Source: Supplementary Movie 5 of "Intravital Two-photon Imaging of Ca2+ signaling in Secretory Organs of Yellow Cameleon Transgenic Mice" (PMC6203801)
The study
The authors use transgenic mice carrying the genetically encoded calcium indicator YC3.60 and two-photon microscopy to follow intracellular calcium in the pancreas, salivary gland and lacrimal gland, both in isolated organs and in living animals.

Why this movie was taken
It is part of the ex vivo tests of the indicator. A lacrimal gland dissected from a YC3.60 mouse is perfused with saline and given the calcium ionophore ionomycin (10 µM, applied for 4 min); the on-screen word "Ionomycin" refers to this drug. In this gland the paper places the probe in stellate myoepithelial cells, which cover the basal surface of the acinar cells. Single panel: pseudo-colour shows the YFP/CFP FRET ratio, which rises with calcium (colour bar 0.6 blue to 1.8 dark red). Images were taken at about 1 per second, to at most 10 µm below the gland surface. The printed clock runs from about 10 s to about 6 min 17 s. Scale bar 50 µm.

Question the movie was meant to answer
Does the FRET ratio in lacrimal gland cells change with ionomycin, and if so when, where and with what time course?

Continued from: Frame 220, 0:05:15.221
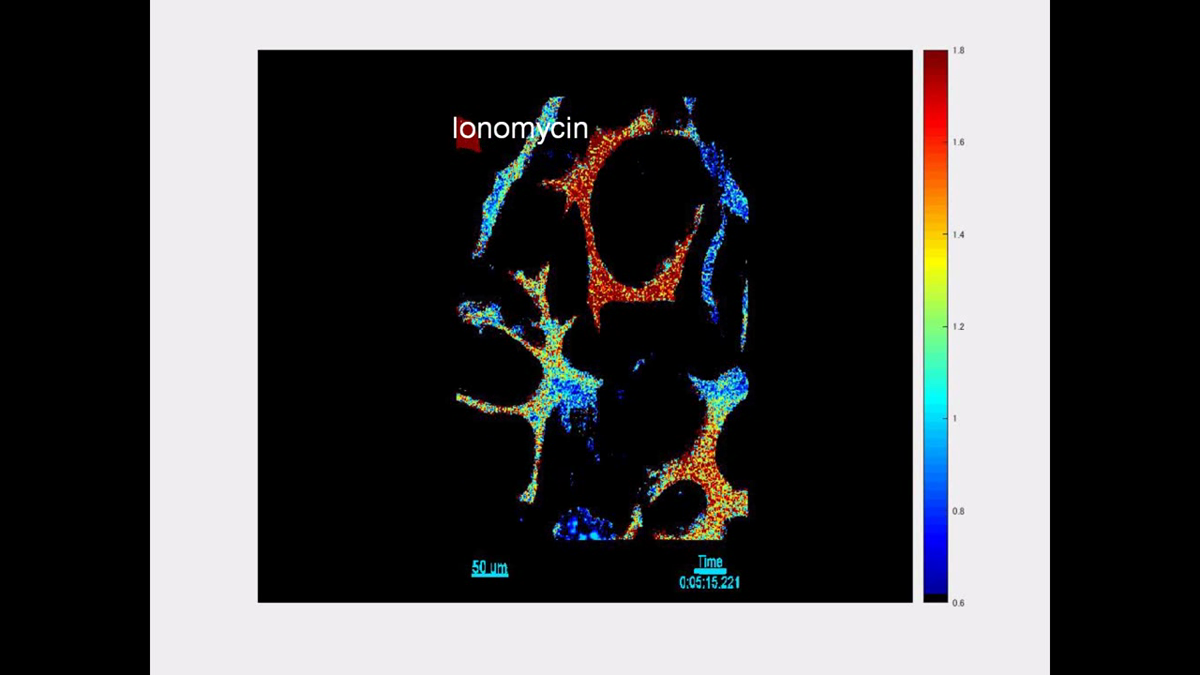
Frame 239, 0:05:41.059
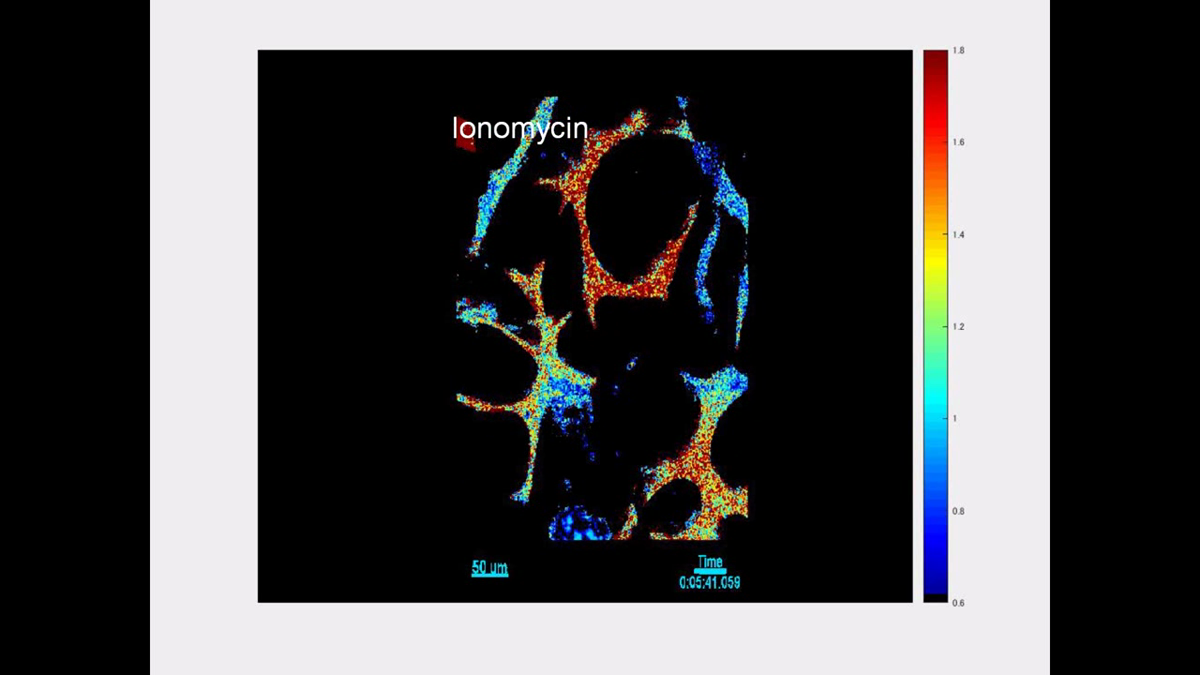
The upper myoepithelial cell holds its second calcium rise much longer than its first, with the ionomycin label still on, and keeps contracting. About a minute after this rise neared the scale limit, its body has eased only to about 1.6 to 1.7, whereas the first rise had fallen to 1.2 to 1.5 over a similar time. Its right-hand arm stays near the top of the scale. Sustained entry through ionophore or store-operated channels therefore fits better than a single store discharge, and removal may also be weakening. Saturation of the scale hides the true peaks.

Sustained calcium comes with sustained tension. The left-hand process shortens to about 19% below resting length and the bottom one to about 11%, and the loop is now about 22 to 23% smaller. The shortening exceeds that of the first rise although the ratio is no higher, so duration probably matters as much as level.

The centre-left cell's forked and left arms warm again by about 5:30, to roughly 1.5 to 1.6, and the upper part of its middle climbs from about 1.3 to 1.4 with them. The rise is therefore not confined to the process ends, and gives no direction of spread. The lower part of the middle stays near 1.2 to 1.3, the lower-right branch point is nearly steady, and the outer strands stay low.

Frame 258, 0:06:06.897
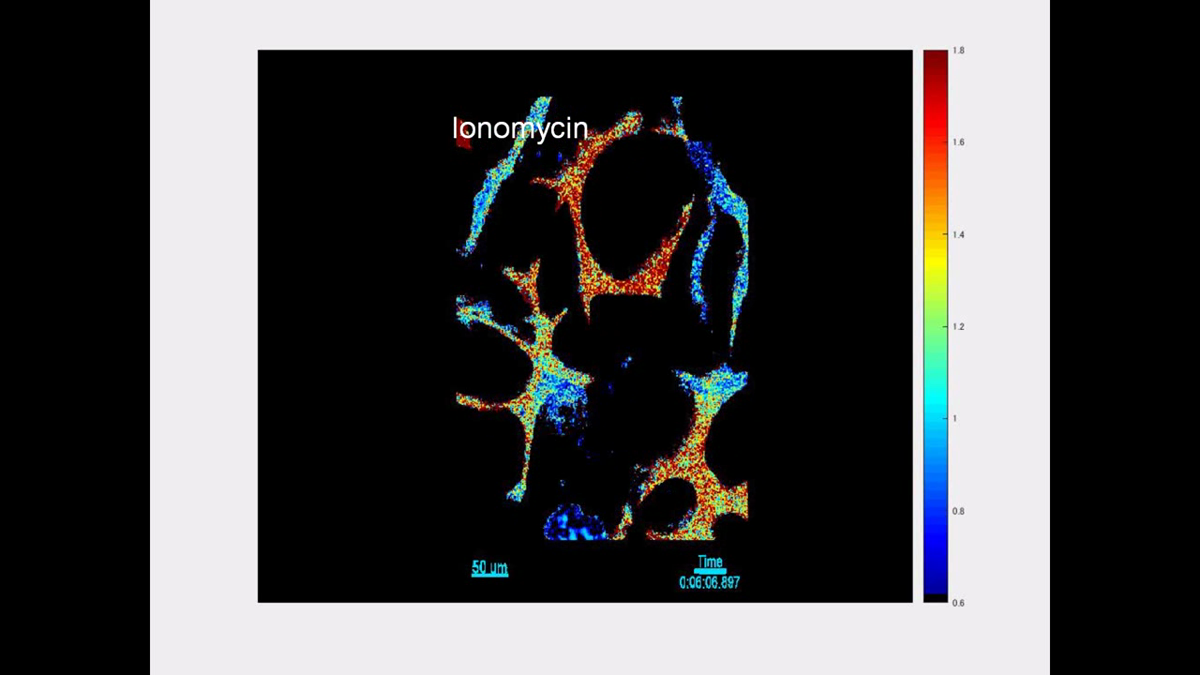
The upper myoepithelial cell stays in its prolonged second calcium rise, now declining only slowly, and remains contracted. Its body and lower branch point ease from about 1.7 to 1.6, while the right-hand arm remains near the top of the scale. Calcium removal is probably just ahead of continuing entry in the body, but not yet in the arm, where saturation could hide a small fall.

The label appeared by 1:48, so the stated 4 min application should have ended near 5:48, yet the label is still shown. The slow easing could therefore include early washout, although ionomycin held in membranes would keep acting for a while.

The upper cell does not relax as its calcium eases. Its left-hand process is about 20% and its bottom process about 13% below resting length, and the loop about 25% smaller, so shortening has slowed but not reversed. Calcium still well above rest would keep myosin active, and a smooth-muscle-like state that holds tension cheaply is possible.

The centre-left cell keeps its forked and left arms at about 1.5 to 1.6 and its middle near 1.3 to 1.4, and the lower-right branch point holds near 1.6. The outer strands remain low. The shared drift of several micrometres leaves the centre-left cell's shape nearly unchanged.

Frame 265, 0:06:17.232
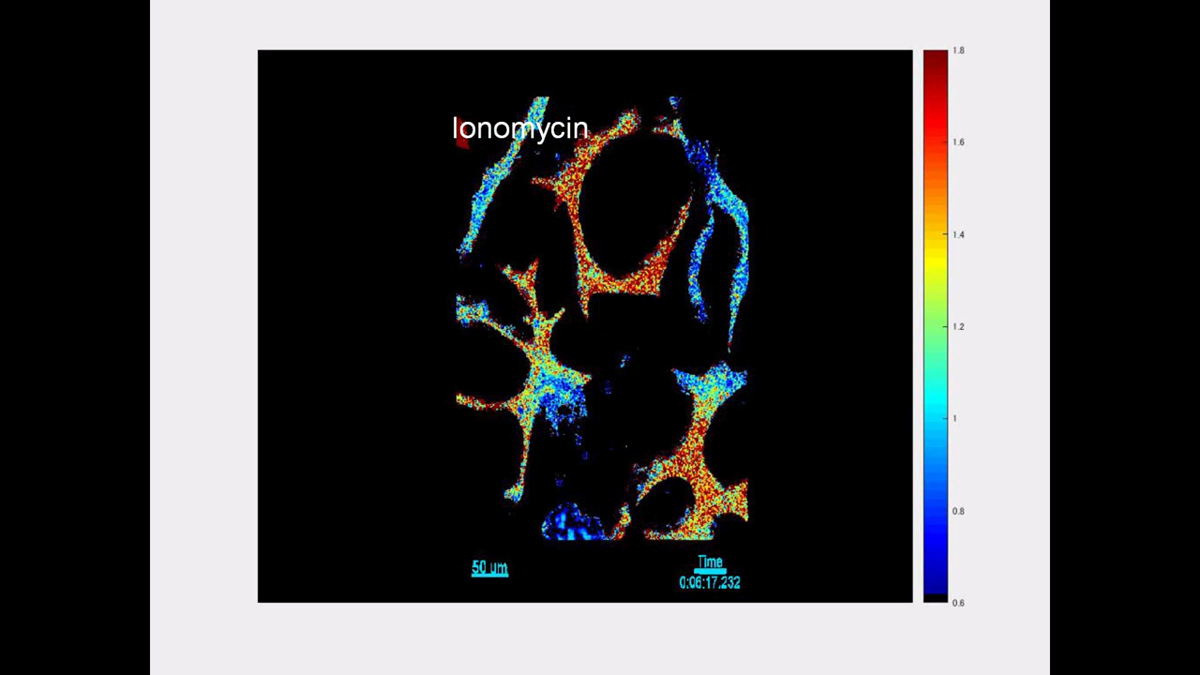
The myoepithelial cells end the movie with calcium still high and the upper cell still contracted. The upper cell's body holds near 1.6 and its right-hand arm near 1.7. The centre-left forked and left arms and the lower-right branch point also stay raised, so entry and removal are probably nearly balanced. This gives no support to the early washout I suggested, and the movie ends too soon to test reversibility.

The upper cell's left-hand process is now about 22% shorter than at rest, and the loop around its space about 26% smaller, while the centre-left cell's arms changed by only a few percent. High calcium in the centre-left arms without matching shortening suggests that contractile strength, attachment or load differs between cells.

Over the whole record, YC3.60 reports a broad rise beginning roughly half a minute after the drug label appears, but its course differs between cells: two large rises in the upper cell, a weaker second rise at the lower-right branch point, and in the centre-left cell one rise that persists in the forked and left arms but falls back in the middle and lower arm. The outer strands rise by only about 0.1. An ionophore should not need receptors, so poor drug access, or a signal there that is not functional probe, seems likelier than missing receptors.

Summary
Lacrimal myoepithelial cells normally convert receptor-driven calcium signals into actin-myosin tension around the acini. Ionomycin bypasses the receptors by carrying calcium across membranes. The upper network rested at ratios of about 0.8 to 1.1, with warmer, fluctuating centre-left and lower-right cells. After the label appeared (1:43 to 1:48), the centre-left forked arm warmed by 1:58. The upper network rose slightly at 2:14 to 2:19, then steeply, nearing saturation by 2:45. It fell to about 1.2 to 1.5 by 3:52, rose again to 1.7 to 1.8 by 4:28 to 4:39, and stayed high to 6:17. Release followed by sustained entry, opposed by pumps, probably explains this.

The upper cell also contracted. Its loop shrank about 17% in area by 3:00, relaxed slightly to about 14% as calcium fell, then tightened to about 26% by the end, while the centre-left cell kept its shape. Shared drift of tens of micrometres by the printed bar is separate from this. The bar gives the upper space about 120 by 240 µm and cell bodies about 30 µm, against 10 to 15 µm reported (PMC6028591), so absolute sizes are doubtful; the percentages are not affected.

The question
Yes, the ratio rises, clearly and in most stellate cells: compare 0:10 with 2:45 and 5:15. Images advance about every 5 s. A local rise at 1:58 may be partly spontaneous; the broad rise starts about half a minute after the label. The upper network shows two rises (peaks about 2:45, and 4:39 onward), and the lower-right branch point a weaker version. The centre-left cell peaks at about 2:50 to 3:10; its forked and left arms then stay near 1.5 to 1.6, while its middle and lower arm return close to rest by about 4:30. The outer strands and pale mass stay low, which argues against a field-wide artefact. Drug arrival time, true peaks above 1.8 and recovery remain unknown, and one gland without a vehicle control cannot prove cause.

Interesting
1. The upper network's right-hand arm lagged in both rises: its tip reached half-rise about 25 s after the body in the first and 50 s after in the second. This could mean relayed calcium release along one cell or between two cells; in human sweat glands, gap-junction inhibitors block the spread of myoepithelial contraction (PMC10657463). Slow local loading remains possible. Confidence: high for the lag, low for the mechanism. Test with faster imaging, a membrane label, gap-junction block, store depletion by thapsigargin, and calcium-free saline.

2. The upper cell shortened after each calcium rise and partly relaxed between them, and its fine contact with the centre-left cell opened at 2:34 to 2:40. Oxytocin shrinks mouse lacrimal acini by about 20% in area (PMC6028591), so the size is plausible, although an ionophore, A23187, was reported not to contract primate sweat ducts (cited in PMC10657463). Acinar shrinkage through secretion, or tilt in a single plane, could contribute. Confidence: high for the shortening, moderate for myoepithelial contraction as its cause. Test with z-stacks, a calcium-independent membrane marker, and myosin or light-chain-kinase inhibitors.

3. The outer strands rise by only about 0.1, although an ionophore needs no receptor. They may receive little drug, clear calcium well, or give autofluorescence; their cell type is uncertain. Confidence: high for the weak response, low for the cause. Test with smooth-muscle actin staining, a probe-free gland, a fluorescent perfusion tracer, and calibration by ionomycin with high calcium, then EGTA.

